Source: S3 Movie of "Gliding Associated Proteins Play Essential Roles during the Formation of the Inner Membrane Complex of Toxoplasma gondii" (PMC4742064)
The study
The authors work on Toxoplasma gondii, a parasite that replicates inside host cells (here human foreskin fibroblasts). They ask whether proteins of the glideosome, the motor complex anchored at the inner membrane complex (IMC, a structure beneath the parasite plasma membrane), have roles during intracellular replication. They use rapamycin-induced DiCre recombination to delete the gene gap40.

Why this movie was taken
To follow living intracellular parasites after gap40 excision (gap40 KOi). Parasites were transiently transfected with IMC1-tomato (red, marks the IMC), left overnight, then given 50 nM rapamycin; imaging began 4 h after rapamycin was added. YFP (green) is expressed once gap40 has been excised. Widefield fluorescence, one image every 7 min, 37°C. The file plays the sequence twice: first red and green together, then red only, so the clock restarts; this is not a new experiment. Printed clock in minutes from start of imaging, 1 to 155. Scale bar 5 µm.

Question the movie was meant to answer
Where are the IMC1 and YFP signals in these parasites, and do their distribution and the parasites' shape change over time?

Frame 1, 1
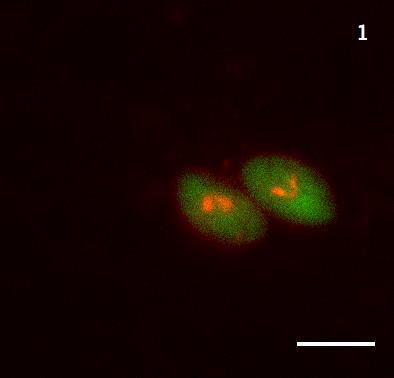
Two Toxoplasma tachyzoites, probably sisters in one vacuole, appear to be early in building the next generation. *T. gondii* normally divides by endodyogeny: two daughters assemble inside an intact mother, each on its own scaffold of flattened IMC membrane sacs lined by a network of alveolin proteins such as IMC1. The scaffolds start near the duplicated centrosomes as small cups, elongate toward the rear and enclose a nucleus and organelles; the mother's IMC is then dismantled and the daughters emerge. GAP40 is a multi-pass IMC membrane protein known for anchoring the gliding motor, and in normal division it reaches young buds before IMC1 does (PMC4134349). The experiment asks whether building or stabilising the IMC also needs it, when the parasite is not gliding.

YFP fills the cytoplasm of both parasites, so both have excised gap40, though GAP40 protein made earlier may persist. Each holds a central pair of compact IMC1-tomato structures, about 1 µm across. In one parasite they lie about 1.1 µm apart with IMC1 material bridging them; in the other they join in a V. Their number and position fit young daughter buds, so bud initiation has probably not been blocked, although misassembled IMC1 could look similar. IMC1 is only faint at the mothers' edges, and both mothers keep a smooth, plump oval shape. The test is whether these buds elongate.

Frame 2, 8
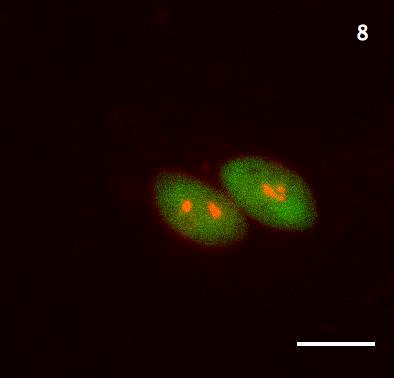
The daughter buds change position inside their mothers over these 7 minutes but do not lengthen. In one parasite the two IMC1 structures move from about 1.1 to 1.8 µm apart, and the material that bridged them is gone, leaving two discrete bodies. In dividing *Toxoplasma* each bud forms beside a centrosome tethered to the nucleus, so separating spindle poles could carry the buds apart; rotation of the pair relative to the focal plane could look similar.

In the sister, the V has folded into a tighter cluster, which may be tilt or may mean its two scaffolds are not separating cleanly. Every structure is still about 1 µm or less, without an obvious open cup. In normal tachyzoites buds elongate for about 3 hours before daughters emerge (PMC4134349), so 7 minutes says nothing yet about a block. Both mothers keep their oval outline and cytoplasmic YFP, so their existing cortex still holds their shape.

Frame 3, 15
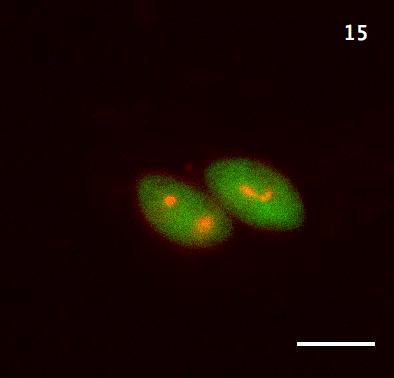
The two IMC1-tomato structures in one parasite keep moving apart, from 1.8 to about 2.7 µm, and now lie along the mother's long axis. The buds may be following separating centrosomes or may no longer be held close to a shared nucleus. A pair at fixed spacing turning into view would lengthen in projection too, and one body is now blurred with a halo, so it has probably changed depth; its larger size is not evidence of growth. Normal *Toxoplasma* buds usually grow side by side, so this end-to-end placement may be an early sign of lost orientation, if it lasts.

In the sister, the cluster has reopened into two lobes still joined by a thin bridge, so its folding at clock 8 was probably mostly tilt. One lobe is curved, as an early cup seen side-on could be, though a bent sheet would look similar. None of the four structures has clearly elongated, and both mothers remain oval.

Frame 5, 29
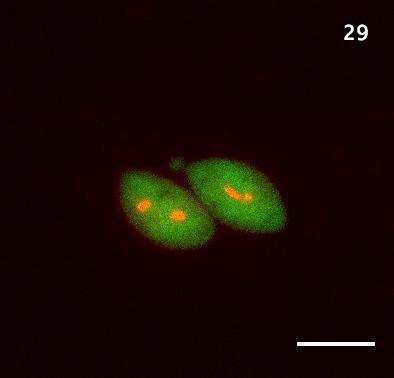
The two bud-like IMC1-tomato bodies in the first parasite are wandering rather than moving steadily apart: they come back from about 2.7 to 1.3 µm, then separate again to about 2.3 µm. Their end-to-end placement was therefore not fixed. They are probably loosely held and carried by nuclear rotation or cytoplasmic motion, with tilt adding to the apparent changes.

In the sister, the two lobes appear separate midway and then joined again, one now rod-like and just over 1 µm long. Because the whole assembly still spans about 2 µm, this more likely shows a scaffold turning into view than a bud growing. About half an hour without convincing elongation makes stalled growth more plausible, but does not prove it.

A round, YFP-containing body becomes visible in the cleft between the sisters, beside one end of the second parasite, just perceptible at clock 22 and clear by 29. It may be a residual body or shed cytoplasm. Both parasites have been gaining YFP since clock 1, so it may have been there already, too dim to see. Both mothers keep their oval shape.

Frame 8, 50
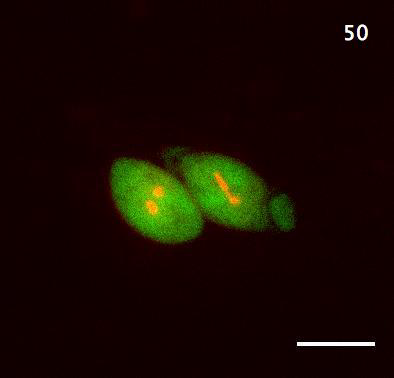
The sister now appears to be losing, or lying against, pieces of YFP-filled cytoplasm at both ends. A second body appears faintly at its far end by clock 43 and reaches about 1.8 by 2.4 µm by clock 50, with no detectable IMC1, while the adjoining cell end becomes blunter and less sharp. A single residual body, my suggestion at clock 29, fits two opposite bodies less well. Cytoplasm may be bulging where the cortex has weakened, although an existing body coming into focus could look similar and no connection is resolved.

Inside the sister, the bent IMC1-tomato assembly straightens into a rod with a terminal knob, spanning about 2.3 µm rather than 2. Straightening or tilt explains this as well as growth does, and no pair of side-by-side cups emerges. In the first parasite, the two bodies approach from 2.3 to about 1.1 µm and turn across the long axis, staying compact. Nearly 50 minutes of reorientation without clear bud elongation strengthens the case for stalled or disordered assembly. Both main cell bodies remain broadly oval.

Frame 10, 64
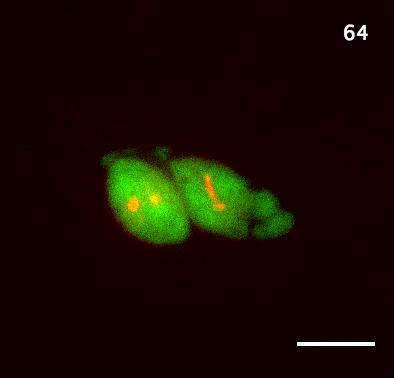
The sister's cytoplasm is probably escaping the support of its cortex at one end. The single YFP-filled body there becomes a lobed cluster by clock 57, and by clock 64 at least two rounded lobes spread across about 3 µm. One now meets the cell end without a clear gap. This change in form makes my clock 50 alternative, one existing body coming into focus, less likely, although a misshapen third parasite or residual material could still be lying alongside. YFP in the lobes is nearly as strong as in the adjoining cell end, while the faint IMC1 haze falls to less than half. Cytoplasm lacking an alveolin scaffold would be expected to round up like this.

A faint YFP crescent also appears at one end of the first parasite by clock 64, so both cells may be affected. YFP has meanwhile risen by about half in the sister and more than doubled in the first parasite since clock 1, as excised parasites keep making reporter; IMC1-tomato shows no such rise.

Inside the sister, the IMC1-tomato rod still spans about 2.3 µm, and only its terminal knob turns. The first parasite's two bodies stay compact; one fades and returns, probably through focus. The scaffolds are still being repositioned rather than visibly enclosing daughters.

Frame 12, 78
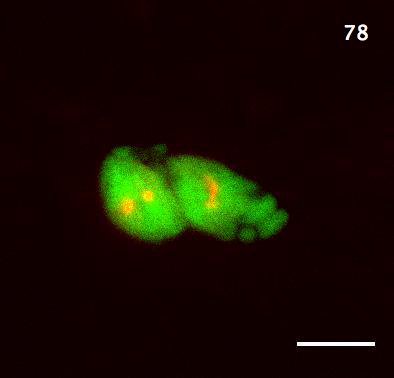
The first parasite is now losing its shape too, which suggests its cortex is giving way locally rather than all over. Within 7 minutes its faint crescent is replaced by a brighter YFP-filled lobe continuous with the cell body, and by clock 78 that end is lopsided, with a flattened flank. The opposite end stays smoothly rounded.

In the sister, YFP now runs from the tapering cell end into the lobes with little gap. This favours bulging cytoplasm over neighbouring debris, though overlap in widefield could mimic a connection. The faint IMC1 haze still drops steeply where the lobes begin, so they probably lie beyond the alveolin-lined cortex, although out-of-focus light from the scaffolds exaggerates the contrast. A body about 1 µm across, with a dark rim, sits apart and may have pinched off.

The IMC1 scaffolds still do not enclose daughters. The sister's rod stays near 2 µm but thickens and kinks, by tilt or buckling, while the first parasite's two bodies remain compact, about 1.5 µm apart. Shape is failing without daughters emerging.

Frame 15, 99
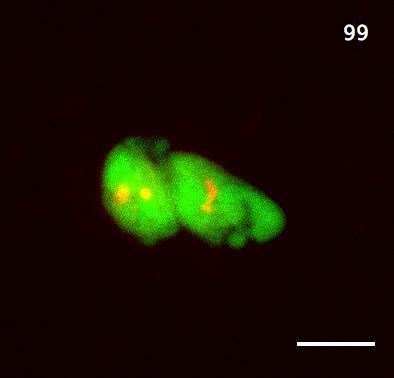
The sister's escaping cytoplasm appears to be flowing together into one large bulge, as connected cytoplasm with little cortical support would. Within 7 minutes its separate lobes give way to a smooth YFP-filled lobe, about 2 by 3 µm by clock 99, that joins the cell body along one flank. This strengthens the case against neighbouring debris, though overlap could still exaggerate the continuity. Beside the join is a YFP-free space, first elongated, then round, then a slit; it is probably a gap between the lobe and the cell rather than an organelle. The 1 µm body stays against the cleft, so it may still be tethered.

The first parasite's lobe persists as a thin, irregular fringe ending in a small bleb. Its opposite end, still smooth at clock 78, now carries a small bump from clock 85 onward, so its shape is failing at both ends.

The IMC1-tomato scaffolds barely change: the two bodies stay about 1.5 µm apart and the kinked rod about 2 µm long. The mothers' shape is therefore deteriorating while daughter assembly looks stalled.

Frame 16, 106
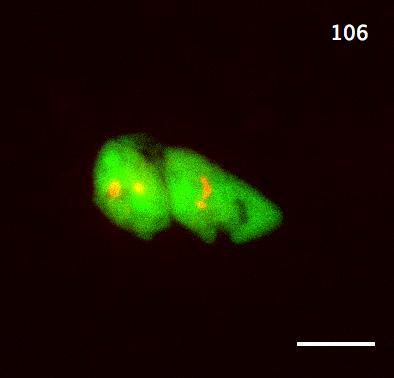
The sister's bulge and cell body now behave as one cytoplasm with an unstable surface. YFP closes around the former cleft, so the bulge meets the cell on both sides of the dark slit, and the two taper together to a blunt point. The 1 µm body has disappeared, leaving a notch beside a new small projection. It was probably drawn back in through a tether, which weakens my clock 78 suggestion that it had pinched off, although it may simply have left focus. With YFP all around it, the slit could be a trapped gap or a vacuole, so my clock 99 preference for a gap is less secure.

In the first parasite, the separate bleb gives way to a dim, continuous fringe, and the bump at the opposite end becomes a more angular corner.

Inside both cells, the IMC1-tomato scaffolds keep their size and spacing, about 1.5 µm between the two bodies and about 2 µm along the rod. The surface is being remodelled within minutes while the scaffolds stay nearly static, so these shape changes are not daughters emerging.

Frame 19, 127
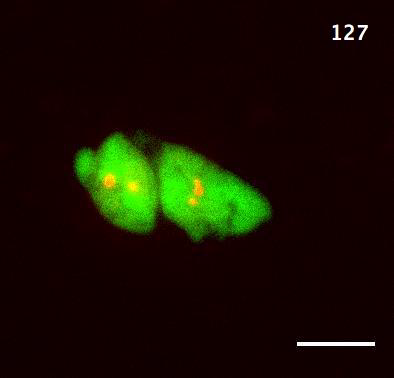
The first parasite's cortex now gives way along its flank as well as near its ends. Between clocks 106 and 113, a rounded YFP-filled lobe appears on the side facing away from the sister. It persists to clock 127 at roughly 1.3 by 2 µm, while the once-convex body narrows to a pointed lemon shape. Cytoplasm has probably been pushed through a weak patch under internal pressure, although an out-of-focus body swinging into view is possible. The angular corner at the other end rounds off again, so my clock 99 reading of failure at both ends was too strong.

In the sister, small lobes fill much of the notch beside the bulge, leaving a ragged edge. The slit fades into a curved groove running toward that edge, which favours a closing fold over a vacuole.

The IMC1-tomato bodies remain about 1.5 µm apart. The sister's assembly looks slightly shorter and thicker, through tilt or compaction, with no sign of elongating daughters.

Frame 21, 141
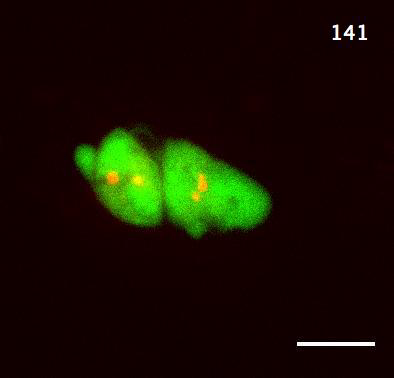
The sister's bulge is now merging smoothly with the cell body, as joined cytoplasm would round up under surface tension where cortical support is weak. By clock 134 the groove no longer reaches the edge and only a round, YFP-poor spot about 0.6 µm across remains, and by clock 141 the bulge's pointed tip has become blunt. The loss of the groove supports the closing fold I favoured at clock 127, but the persistent spot could be a trapped pocket or a vacuole. The opposite flank now has a shallow waist, probably marking where the old cell body meets the bulge. Most of the ragged edge has smoothed, leaving one rounded bleb.

The first parasite's side lobe persists without growing, so outflow there has probably slowed, and its body stays lemon-shaped. YFP has levelled off in both parasites at more than twice its starting brightness, although part of the signal is near the display ceiling.

The IMC1-tomato bodies remain about 1.5 to 1.7 µm apart, and the sister's assembly keeps its kinked form. Normal daughters emerge only some 180 to 210 minutes after initiation (PMC4134349), so missing daughters alone would not be abnormal yet. The absence of any lengthening over 140 minutes, when buds should be elongating, makes arrested growth the stronger reading, although light damage could contribute.

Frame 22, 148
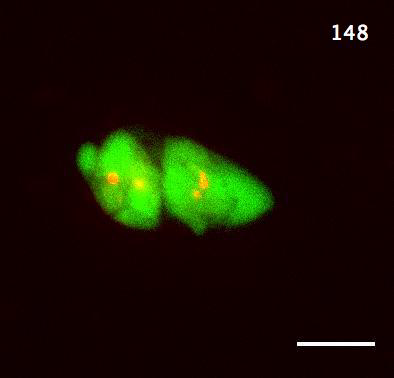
The sister now behaves as one tapered body, its old cell body and bulge having nearly merged. The waist between them flattens to an almost straight flank, and the YFP-poor spot fades to a faint smudge, which fits a trapped pocket closing better than a lasting vacuole, though it may have shifted out of focus. The bulge's tip, blunt at clock 141, is slightly pointed again, so my surface-tension explanation was too simple; residual cortex or the vacuole wall may also shape it. The remaining bleb narrows to a small spike, probably drawing back into the cell.

The first parasite keeps its side lobe without enlargement. Beneath one IMC1-tomato body, a YFP-poor patch is more sharply defined, perhaps an organelle or vacuole excluding cytoplasm.

The IMC1-tomato bodies stay compact, about 1.7 µm apart. Faint material beside the sister's kinked rod may be another part of its scaffold, but it encloses no daughter. Continued surface remodelling shows that the cells remain dynamic while budding looks arrested.

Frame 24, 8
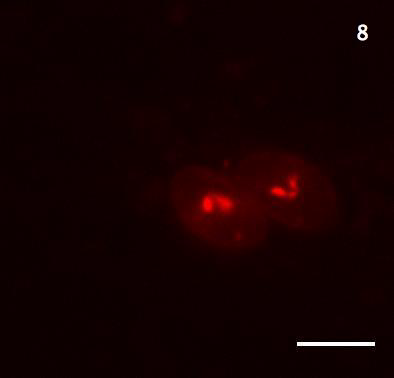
The sequence has restarted without YFP, so the parasites have not recovered their oval shape; this is the early state seen again. The second pass opens with an empty image, so this is the clock 1 picture, and every time printed from here runs one image (7 minutes) late. With the cytoplasmic signal gone, IMC1-tomato proves strongly concentrated in the central scaffolds, over a faint haze that fills both mothers without a strong cortical rim. Newly made IMC protein is known to go to growing daughters rather than the mother's cortex, at least for GAP40 (PMC4134349), which would leave the mothers dim; the haze is probably out-of-focus mother cortex plus some unassembled protein.

The first parasite's two elongated bodies, each up to about 1 µm long, lie about 1.1 µm apart and are joined by a faint arch, while the sister keeps a V of short rods. This looks like two linked early buds in each parasite.

By clock 148 the first parasite's bodies were rounder and no longer, which supports arrest or compaction rather than slow growth, although focus and tilt contribute. Small IMC1 specks near the mothers' edges may be stray aggregates.

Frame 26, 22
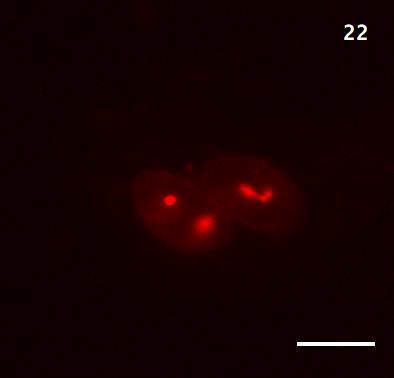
The first parasite's two daughter scaffolds come apart, while the sister's stay joined. IMC1-tomato alone shows the faint arch between the first pair gone by printed clock 15, as their separation widens from about 1.1 to 1.8 and then 2.7 µm. The buds are probably carried by separating centrosomes or a turning nucleus, though the first pass showed them drifting back together, so this is not lasting segregation.

The sister's V folds and reopens into a bent assembly about 2 µm across, its arms still linked by IMC1. This may be one misassembled scaffold, or two buds overlapping in projection.

In the first parasite, one body is already small and round by clock 22, while the other is blurred by defocus. Their later roundness is therefore weaker evidence for gradual compaction than I said at the restart; an end-on view could explain it. The mothers' faint IMC1 haze remains oval, so their cortex still holds.

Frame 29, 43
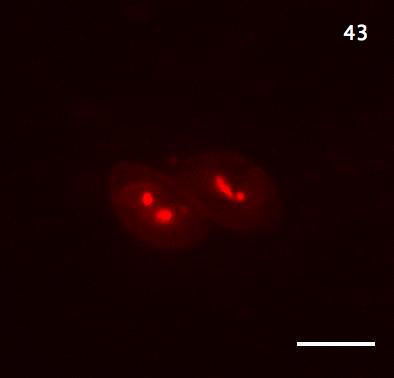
The daughter scaffolds are still being moved around rather than built up. In the first parasite, the two IMC1-tomato bodies swing from 2.7 µm apart to 1.3, out to 2.3 and back to about 1.5, turning as they go. They stay about 1 µm or less, and both are compact when sharply focused, so this is probably loose carriage by a turning nucleus or cytoplasm, plus tilt, without visible elongation.

The sister's bent assembly resolves into a rod about 1.5 µm long and a small round knob. A gap opens between them by clock 29, though that image is dim, and closes again by clock 36. This modestly favours two unequal or differently tilted buds held together over the single misassembled scaffold I also offered at clock 22. The rod looks slightly longer, but the whole assembly only reaches about 2.3 µm, so straightening explains this as well as growth.

Both mothers' faint IMC1 haze stays broadly oval. Uneven haze in the first parasite encloses no clear daughter.

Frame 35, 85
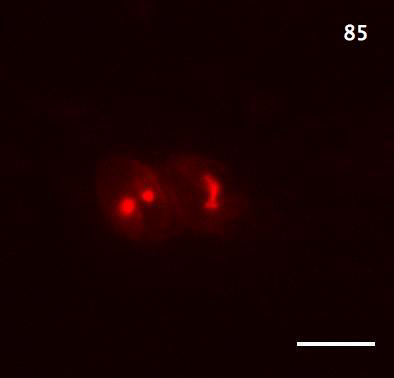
The daughter scaffolds go on turning inside their mothers without clear growth. In the first parasite, the line joining the two IMC1-tomato bodies swings round by roughly 90° or more between clocks 50 and 71, then changes little, while the mother's own axis turns much less. They close to about 1 µm and settle near 1.4 to 1.5 µm, which fits a pair carried by a turning nucleus better than independent drift. Both end up round where they had been oval, through end-on views, defocus or compaction. One broadens from about 1.2 to 1.5 µm and looks blurred, so focus is likelier than growth.

The sister's rod and knob stay joined in every image and swing together, which weakens the two-bud reading I modestly favoured at clock 43 and favours one connected, misshapen scaffold. Its span peaks near 2.4 µm, then falls to about 2.1 as the knob becomes a crossways foot and the rod bends. Buckling would explain this, as would a curved sheet turning.

The sister's IMC1 haze becomes less evenly oval at the far end. A darker patch beside the first parasite's bodies may be a nucleus or vacuole excluding the haze; no daughter is enclosed.

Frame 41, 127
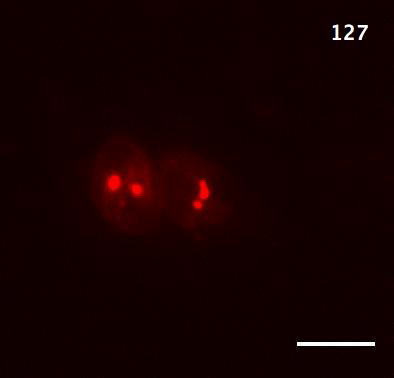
The daughter scaffolds remain stalled, and part of their apparent movement now comes from the whole parasite turning. In the first parasite, the line joining the two IMC1-tomato bodies swings by about 45°, while the mother becomes more upright in the same direction by only about 5–15°. Whole-cell turning therefore explains a minority of the swing, and turning of the nucleus or cytoplasm inside remains likely. The bodies stay about 1.5 µm apart; one broadens to about 1.6 µm at clock 106 and shrinks back by 127, as focus would produce, so neither lengthens lastingly.

In the sister, the crossways foot rounds into a knob and a narrow neck forms between it and the rod by clocks 113–120. They stay in close contact, but this makes my clock 85 preference for one connected scaffold less secure: two abutting buds, or a pinching sheet, fit as well. The rod shortens and thickens slightly, through tilt or compaction.

A faint IMC1 edge outlines the first mother as a fairly smooth oval, inside the YFP-filled side lobe, which carries only about half the mother's IMC1 haze. In the sister the haze drops away where the YFP-filled bulge begins. Freely soluble IMC1 would have followed YFP outward, so the haze is probably mostly cortical. Cytoplasm has therefore probably moved beyond the IMC, with the plasma membrane lifting away from it, although no membrane marker shows that.

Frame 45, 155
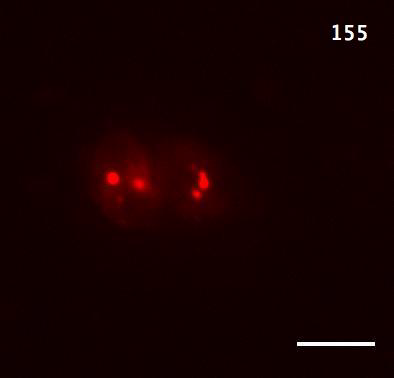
Daughter building ends this sequence where it began, with IMC1 gathered into small scaffolds that never visibly elongate into daughters. In the first parasite, the two IMC1-tomato bodies end about 1.7 µm apart instead of 1.5, a change small enough for tilt. One stays compact while its partner dims and blurs intermittently, probably through focus. The sister's rod and knob hold their span near 1.9 µm and remain in contact.

A faint IMC1 speck in the sister appears about 2 µm from the rod's tip at clocks 134–141 and within 1 µm by 155. If it is one object, it is mobile, so the nearby material I called part of the scaffold at clock 148 in the first pass may be a loose fragment or aggregate.

Over the 147 minutes actually imaged, the pattern best fits buds that start but cannot extend their IMC, while the mothers' surfaces deform. In the study's gap40-intact movie, parasites carrying the same IMC1-tomato form two open, side-by-side sheaths that keep enlarging, so the marker alone does not stop budding. That is consistent with a role for GAP40 in IMC assembly or stability; light damage remains possible, because that movie does not state a matching exposure.

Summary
*Toxoplasma* normally divides by building two daughters inside the mother, each on an elongating IMC scaffold lined by alveolins such as IMC1. The movie asks whether this needs GAP40. At clock 1, both sister parasites are smooth ovals whose cytoplasmic YFP reports gap40 excision, and each holds small IMC1-tomato structures that look like early daughter buds. In the first parasite, the two bodies separate to about 2.7 µm by clock 15, drift back, turn and settle about 1.5 µm apart, probably carried mainly by the nucleus, with some turning of the whole cell. The sister's V becomes a rod and knob by clock 50, then a kinked assembly about 2 µm long. Nothing visibly encloses a daughter by clock 148, the last image (the second pass prints each time 7 minutes late). Meanwhile YFP more than doubles in both parasites, levelling off from about clock 113. A YFP-filled body shows in the cleft between the sisters by clock 29. Others appear at the sister's far end from clock 43, fuse into one bulge and nearly merge with the cell by 148. The first parasite deforms from about clock 71 and carries a side lobe from 113.

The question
The movie answers the descriptive question clearly for two parasites. IMC1 is concentrated in small internal structures, with only faint signal elsewhere; these structures move, turn and change outline without convincing elongation (clocks 1, 15, 50 and 148). YFP stays cytoplasmic, brightens and extends into the lobes as the ovals become misshapen (clocks 1, 50 and 127). The faint IMC1 haze does not follow: the bulge and side lobe hold roughly a third to half of the cell body's haze at similar YFP brightness. Cytoplasm has therefore probably moved beyond the IMC, though out-of-focus light blurs the comparison. Whether the lobes are all continuous with the cells is less certain, because widefield overlap can mimic a connection. The movie only partly answers why. In the study's gap40-intact movie, the same marker outlines two open, side-by-side daughters that keep enlarging, so IMC1-tomato alone does not block budding. Stalled budding and a failing cortex fit loss of GAP40, but GAP40 protein is not measured, and light damage, rapamycin or unusually high IMC1-tomato remain possible.

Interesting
1. Both sisters' scaffolds stay at a similar, early size. GAP40 normally reaches buds before IMC1 (PMC4134349), so it may be needed for bud extension rather than initiation, or residual GAP40 may have supported the start. Normal elongation takes about 3 hours (PMC4134349), so the missing lengthening, not missing emergence, is the evidence. Moderate confidence. Test: image GAP40 depletion together with an apical bud marker, centrosomes and nuclei, in excised and control parasites.

2. The mothers' surfaces bulge with little IMC1 in the bulges, and the sister's bulge later blends into the cell. The plasma membrane may lift off the IMC, letting cytoplasm move through weak patches independently of daughter emergence. The study's transmission movie of these same two parasites is labelled as showing such dissociation. Moderate confidence in separation, low in how it arises. Test: 3D imaging with plasma membrane and endogenous IMC markers, electron microscopy for IMC gaps, and photobleaching of YFP in a lobe to test continuity.

3. The sister's IMC1 rod and knob remain in contact, whereas the first parasite's bodies separate. Buds may fail to resolve, or alveolins may aggregate. Low confidence. Test: super-resolution imaging of IMC1, IMC membrane and tubulin, plus IMC1 photobleaching to see whether material still exchanges.

